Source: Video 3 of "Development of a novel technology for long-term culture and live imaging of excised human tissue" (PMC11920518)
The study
The authors develop a way to culture pieces of excised human skin, infusing medium into the tissue through microneedles, and use confocal microscopy to film living cells, matrix fibres and skin appendages in it.

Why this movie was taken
It is one of a set of time-lapses of appendages and fat in unfixed, excised human abdominal skin; this one is of hair follicles in the dermis. No drug or genetic treatment is described. Blue: nuclei (NucBlue) plus autofluorescence of elastin fibres (high intensity) and collagen fibres (low intensity). Green: cell membranes (CellMask). Red: microtubules (SPY650-Tubulin). Single panel. The clock, top left, is hh:mm and runs from 00:00 to 10:45, which works out to about 5 min per frame over 130 frames, some of them repeats. Scale bar 50 µm. Whether each frame is a projection or a 3D rendering is not stated.

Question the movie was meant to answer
What can be seen over time of the follicle cells and the surrounding elastin and collagen fibres in cultured excised skin, and what, if anything, changes?

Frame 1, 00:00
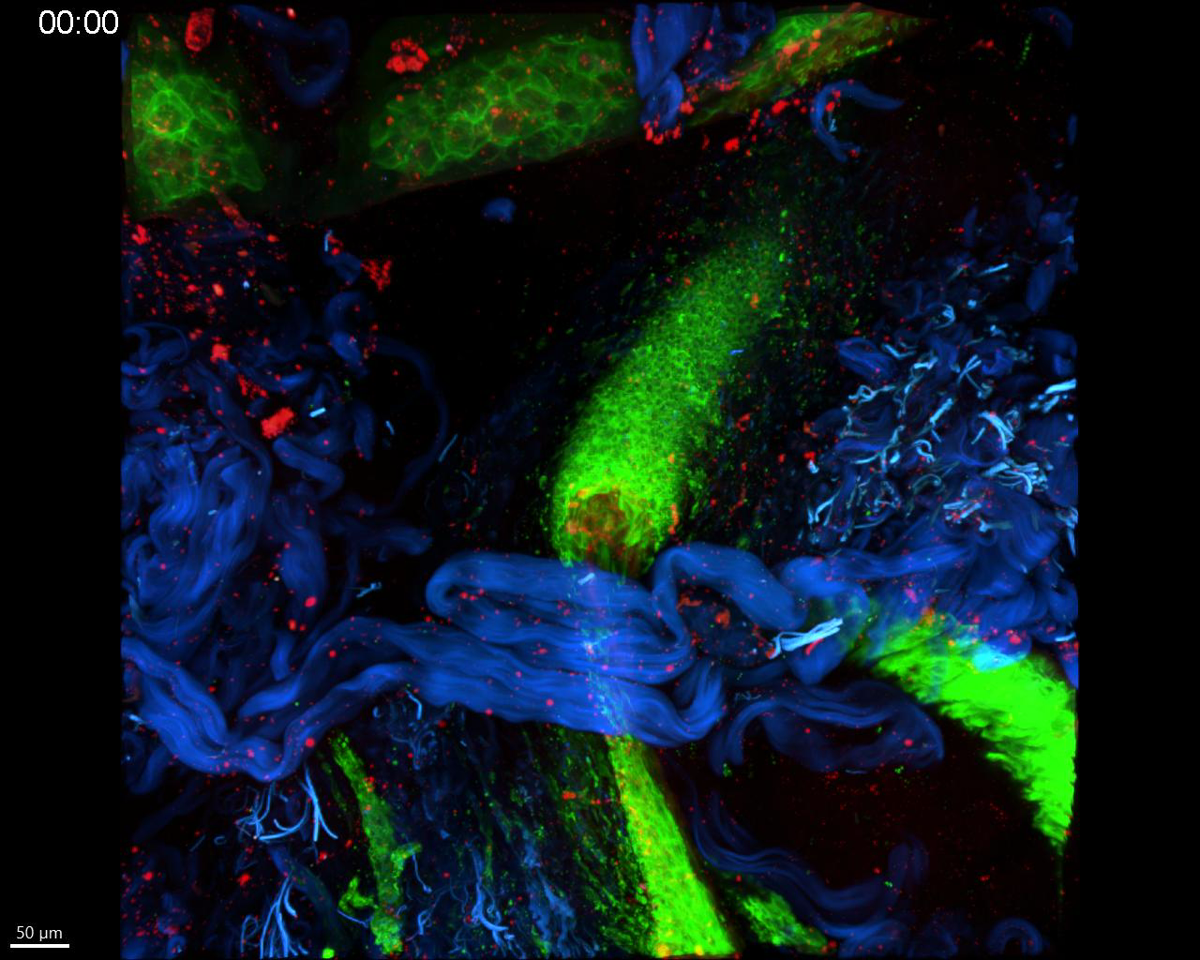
The hair follicle is an epithelial tube sunk into the dermis. Its keratinocytes form concentric root sheaths that support the hair, and in intact skin sebaceous lobules empty lipid into its canal by the bursting of mature sebocytes. Around it, collagen bundles carry tension and elastin restores shape after stretch. Excision removes blood supply and the skin's natural tension, so the film asks whether cells and matrix stay in place, move or deteriorate over nearly 11 h of culture.

At the start, the architecture is intact. CellMask outlines a tightly packed mosaic of small cells in the central oblique column, about 90 to 100 µm wide, consistent with follicular epithelium. The larger polygonal cells in the lobes above it are probably sebocytes. The strongly stained, frayed-edged band to the right could be another follicle or a muscle strip; its identity is unclear. Thick, folded collagen bundles, with the crimp expected of slack tissue, cross over the follicle, which shows faintly through them and continues beyond as a narrower column; thin, curled elastin fibres cluster beside it. Just above the collagen the small-cell mosaic stops at a sharp edge around a streaked, tubulin-stained patch, probably an inner sheath layer. Elsewhere the tubulin dye marks mostly scattered spots and clumps, which may be dermal cells or dye aggregates, rather than resolved microtubules. NucBlue resolves no nuclei in the follicle, so division will be hard to score. Continuous membrane outlines suggest preserved cells, but one frame cannot show viability.

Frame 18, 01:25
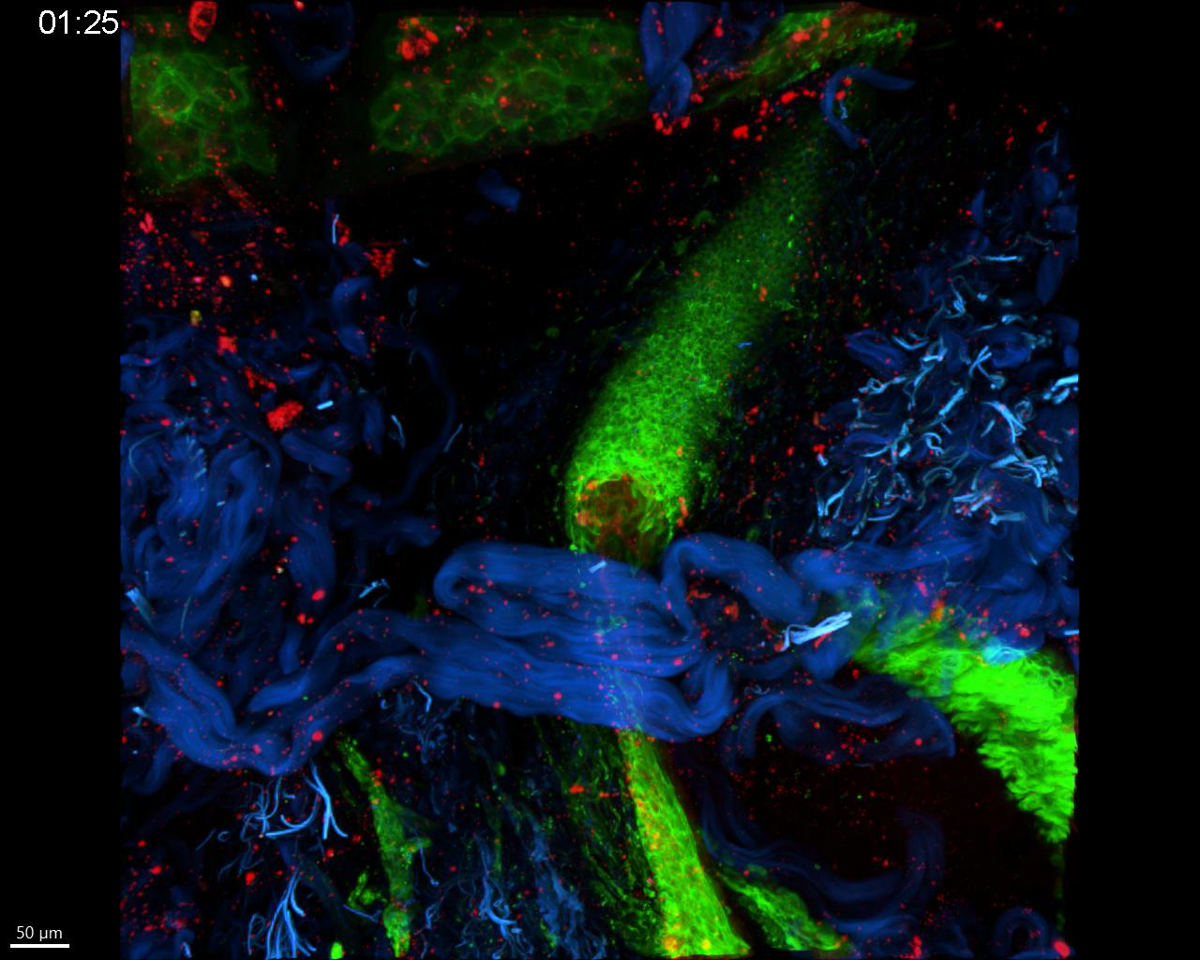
The tissue mostly settles as a connected piece, without visibly rebuilding itself. Follicle, collagen folds and elastin tufts shift together by roughly 5 to 15 µm, mostly in the first 45 min, while the collagen keeps its crimp and individual elastin fibres keep their curls. The piece also stretches slightly: the probable sebaceous lobes end up about 6 µm further from the lower dermis. That probably reflects slack tissue relaxing or swelling in medium, perhaps with some stage drift or tilt. More of the follicle's upper shaft comes into view, too quickly for epithelial growth and better explained by a change in its depth or tilt.

The follicular keratinocytes still form a continuous small-cell mosaic, and I see no division or migration. CellMask outlines fade in the probable sebocytes and along parts of the follicle, but collagen autofluorescence dims by about a quarter as well, so part of the loss is not specific to cells; bleaching or altered focal depth could explain it, and it does not establish membrane loss. Small membrane- and tubulin-dye specks change position in the dark space below the collagen, whereas spots on the fibres largely stay put. They are probably loose debris or dye particles in fluid, although mobile cells cannot be excluded.

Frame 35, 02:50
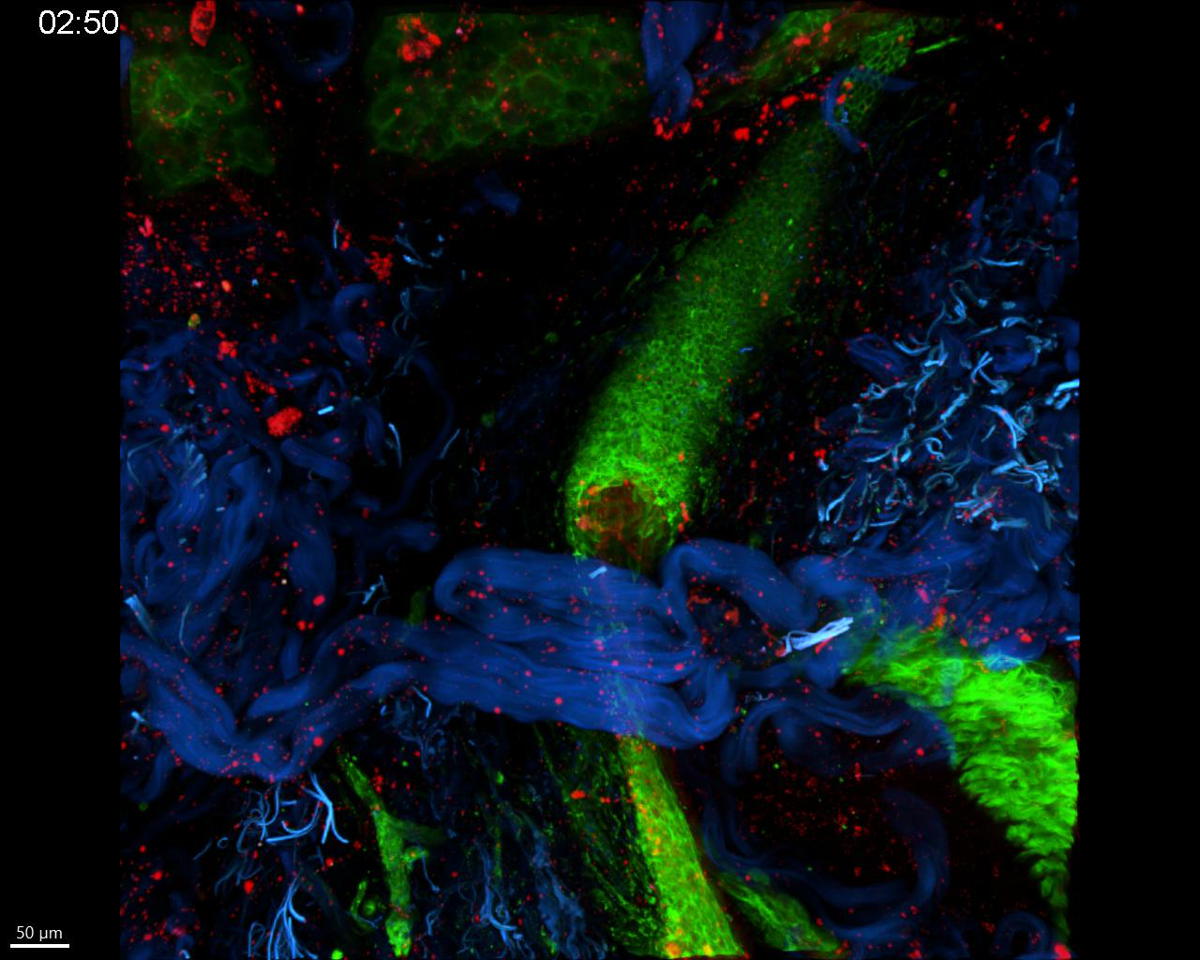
The follicle and surrounding dermis hold their organisation, with no clear growth, division or remodelling. The small-cell follicular mosaic, the folded collagen and individual elastin curls stay nearly unchanged, and the whole field shifts by only about 5 µm, so the earlier settling has slowed. The upper shaft and the few elastin strands left of the follicle also stay almost constant in extent and brightness. The frayed band is the exception: its tapered tip lengthens gradually over the interval. A slow change in tissue height or imaged depth, uncovering more of an existing sloping structure, explains this better than cell growth.

The body of the band shows wavy, roughly parallel strands, as smooth muscle might, but its upper edge carries closed, rounded cell outlines with dark centres. Such outlines favour an epithelium cut at a slant, perhaps another follicle or a gland, over an arrector muscle. I see no contraction in it. Specks below the collagen keep changing position and become somewhat more numerous late on, consistent with particles drifting in fluid rather than directed migration. Membrane outlines in the probable sebocytes remain dim but recognisable, with no bursting seen.

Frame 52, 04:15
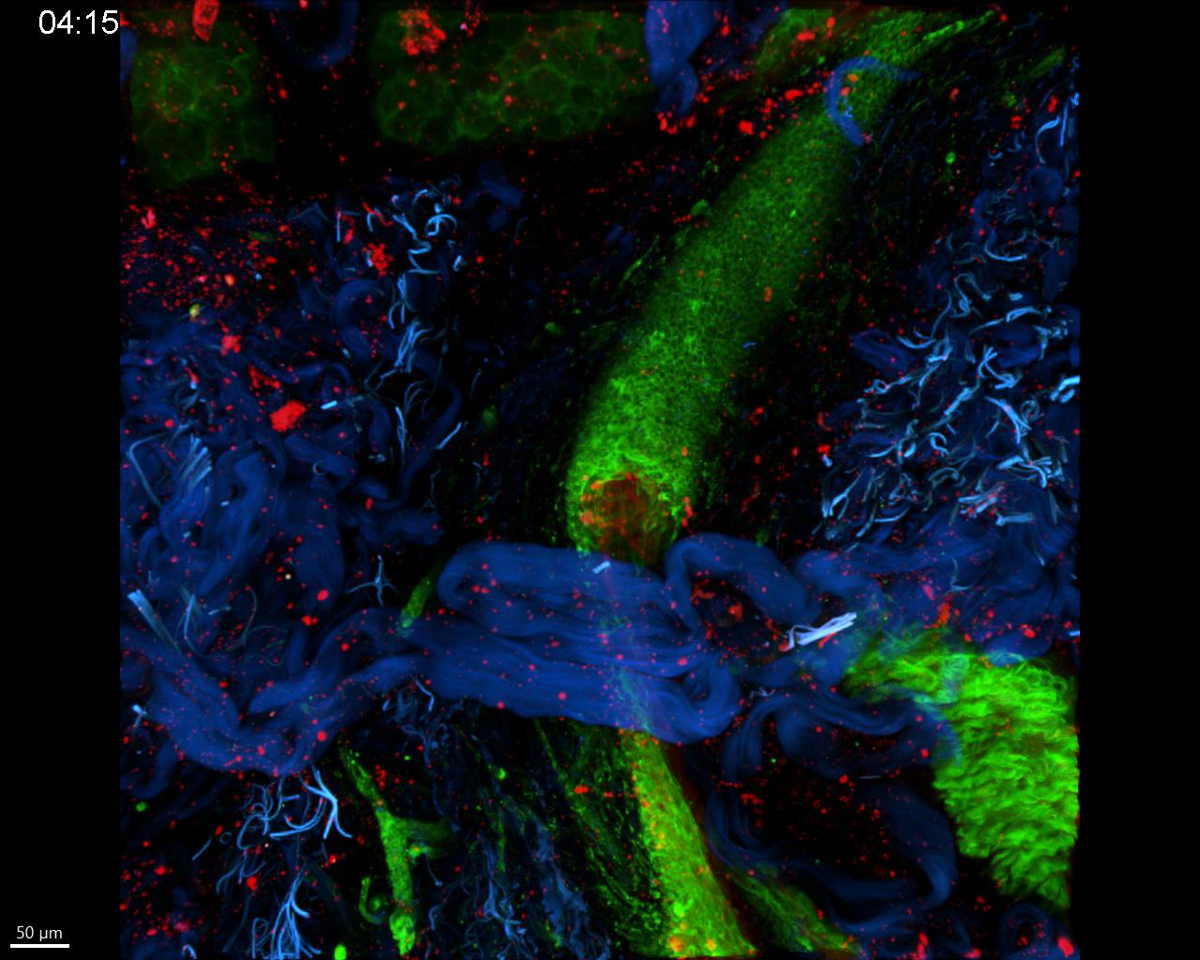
The tissue keeps creeping as one connected sheet, and I see no cell behaviour that would drive it. Collagen folds, the elastin bundle beside the frayed band and the follicle shift the same way by about 3 to 8 µm, keeping their crimp and curls. This is probably slow relaxation or swelling of slack dermis, or stage drift.

Elastin curls left of the follicle become much more numerous, from about 03:20 and mainly after 03:45, while the upper shaft widens and the frayed band loses its tapered tip and broadens. Elastin assembly is far slower than this: in a human fibroblast culture a network took days to build (PMC4740895). These were therefore probably existing fibres rising into the imaged depth. The band broadens without bunching and nearby collagen is not drawn toward it, so nothing suggests contraction; more of a sloping, probably epithelial structure is entering view.

The follicular keratinocytes retain their small-cell mosaic, without visible division or shedding. Probable sebocytes remain dim but outlined, and specks below the collagen still change position without a consistent direction.

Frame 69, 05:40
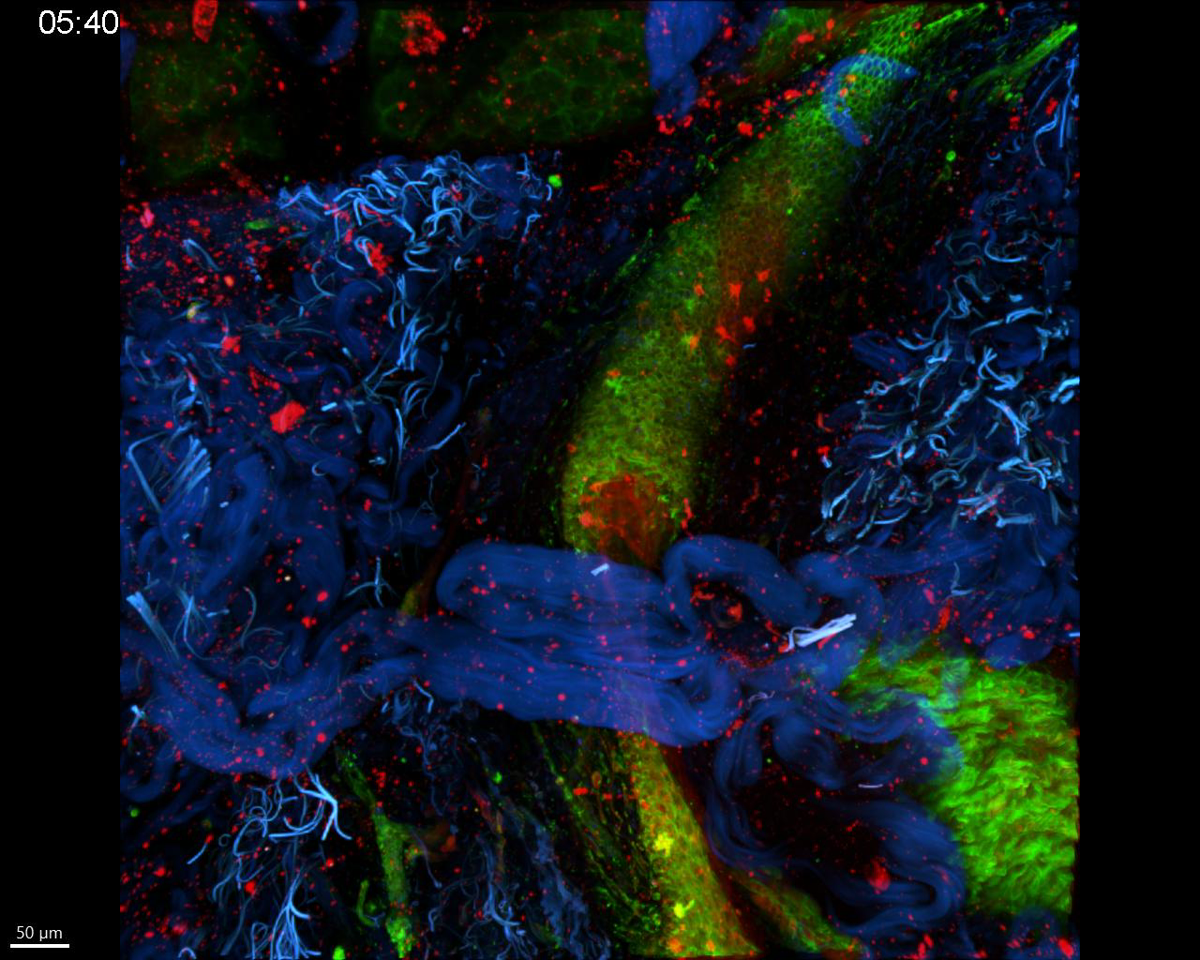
The follicular epithelium is changing its staining more than its structure: keratinocytes along the middle and lower shaft lose CellMask signal and gain tubulin-dye signal. The mixed staining is evident in the lower follicle by about 05:00, then spreads along the upper shaft, strongest between 05:25 and 05:40. The small-cell mosaic persists and no filaments or spindles resolve, so this does not show microtubule assembly. SPY-tubulin is a cell-permeant dye, so slow penetration combined with CellMask bleaching or internalisation is plausible. Membrane failure and cell stress could also give this picture, and no viability marker separates them.

Among the keratinocytes of the shaft's right flank, about ten discrete tubulin-bright cells appear from about 05:00. Several are angular with short tapering processes, unlike the rounded mosaic around them, which suggests resident dendritic cells such as Langerhans cells or melanocytes; without a marker, individual dye-loaded keratinocytes remain possible.

Sideways creep has nearly stopped, since collagen folds and elastin rods hold position. Elastin still fills in beside the probable sebaceous lobes, and more of the collagen loop by the frayed band appears, consistent with continued change in imaged depth. The band neither shortens nor bunches.

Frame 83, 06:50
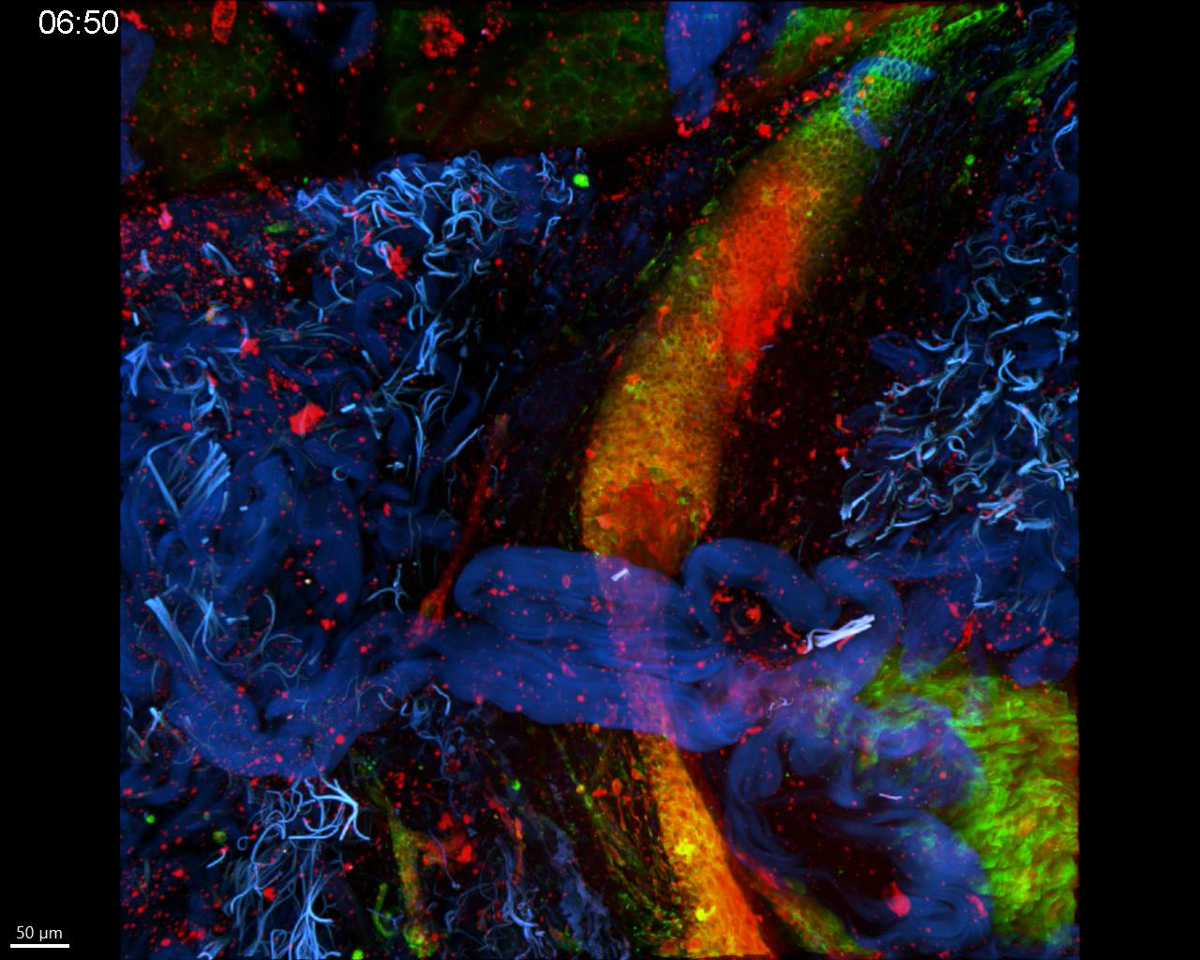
The follicular keratinocytes now load strongly with tubulin dye. The rise steepens after about 06:05, and by 06:50 it dominates the shaft, with signal about two and a half times its 05:40 level, and shows through the collagen crossing it. The cell mosaic persists without resolved spindles. Probable sebocytes gain little and the frayed band only modestly, so a global imaging change is unlikely. SPY-tubulin brightens when it binds tubulin, so the rise probably reflects dye reaching and accumulating in the epithelium. Reduced dye efflux could do the same, since the related probe SiR-tubulin is exported by P-glycoprotein (PMC6994698), as could leakier, stressed membranes.

The brightest patch intensifies in place on the upper shaft. Its straight margin does not travel with the tissue, so it is probably an image-processing edge rather than a cell boundary. The discrete bright cells do move with the tissue and keep their places in the mosaic until the surrounding glow swallows them; they are not migrating, though resident dendritic cells would behave the same way. Left of the follicle, a slender strand about 200 µm long also gains dye along its length; it may be a nerve or capillary, already faintly present rather than newly grown.

Sideways creep resumes, mainly after 06:15, carrying follicle, collagen and elastin together by roughly 15 µm without visible matrix remodelling.

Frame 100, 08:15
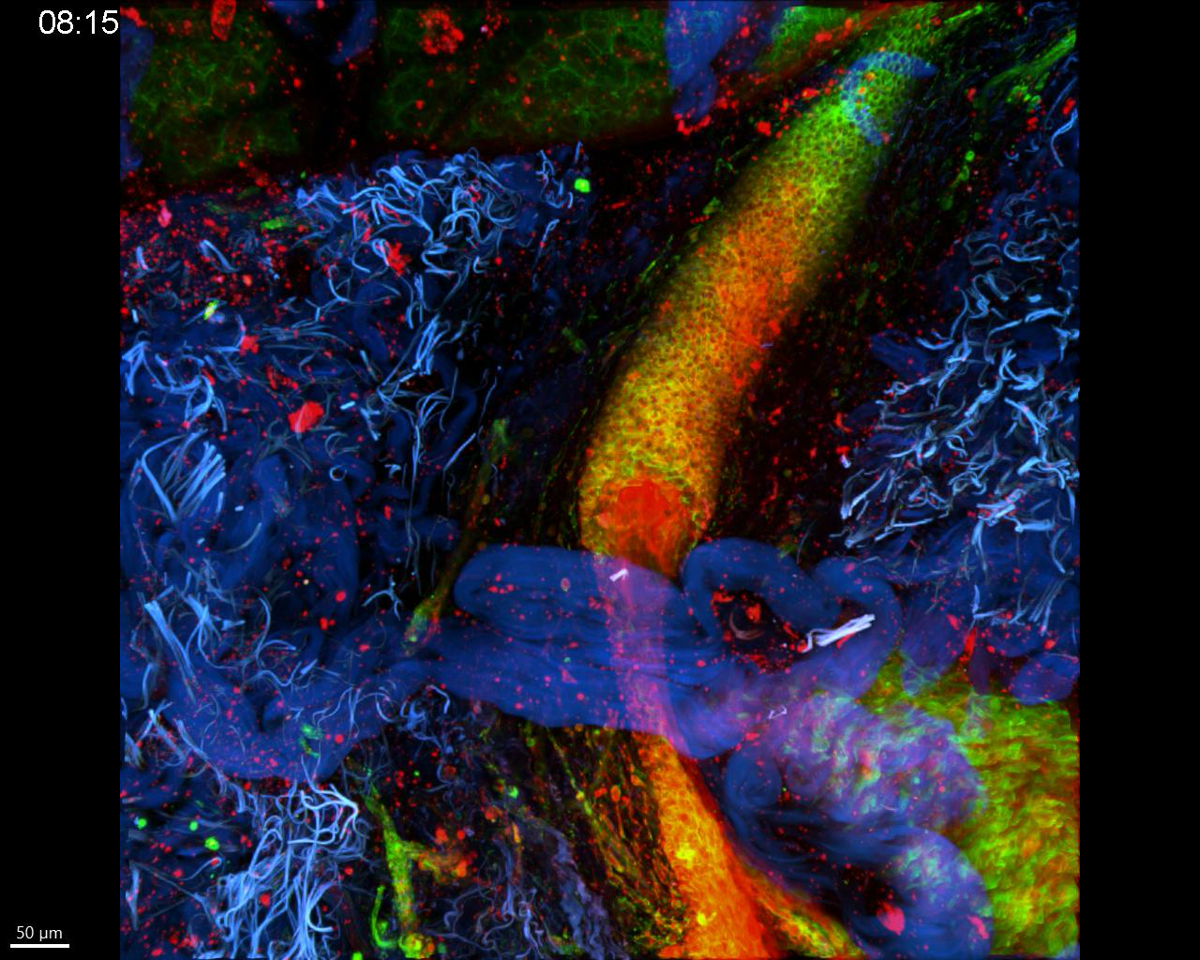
The follicular epithelium's dye balance partly reverses. The tubulin-bright patch on the upper shaft holds until about 07:30, then fades, while CellMask outlines recover and the small-cell mosaic sharpens by 08:15. CellMask also strengthens in the probable sebocytes and in the slender strand left of the follicle, mainly after 07:45. Recovery in separate tissues weakens irreversible membrane failure or bleaching as explanations. Collagen and elastin, which carry no dye, brighten too, so a change in imaged depth or light collection is likelier than renewed dye delivery alone. Keratinocytes just above the collagen and in the lower follicle do the opposite, gaining tubulin signal, so depth or dye access probably differs along the tilted follicle.

The frayed band, probably an epithelium cut at a slant, shows more wavy strands beneath and through the collagen fold, without shortening. Collagen also fills part of the dark gap beside it, and elastin thickens at lower left, again probably pre-existing structures entering the imaged volume. The upper tissue has nearly stopped creeping, but after about 07:35 the lower follicle and the dermis left of it begin to slide away from the probable sebaceous lobes, by about 3 to 7 µm. I see no division or migration.

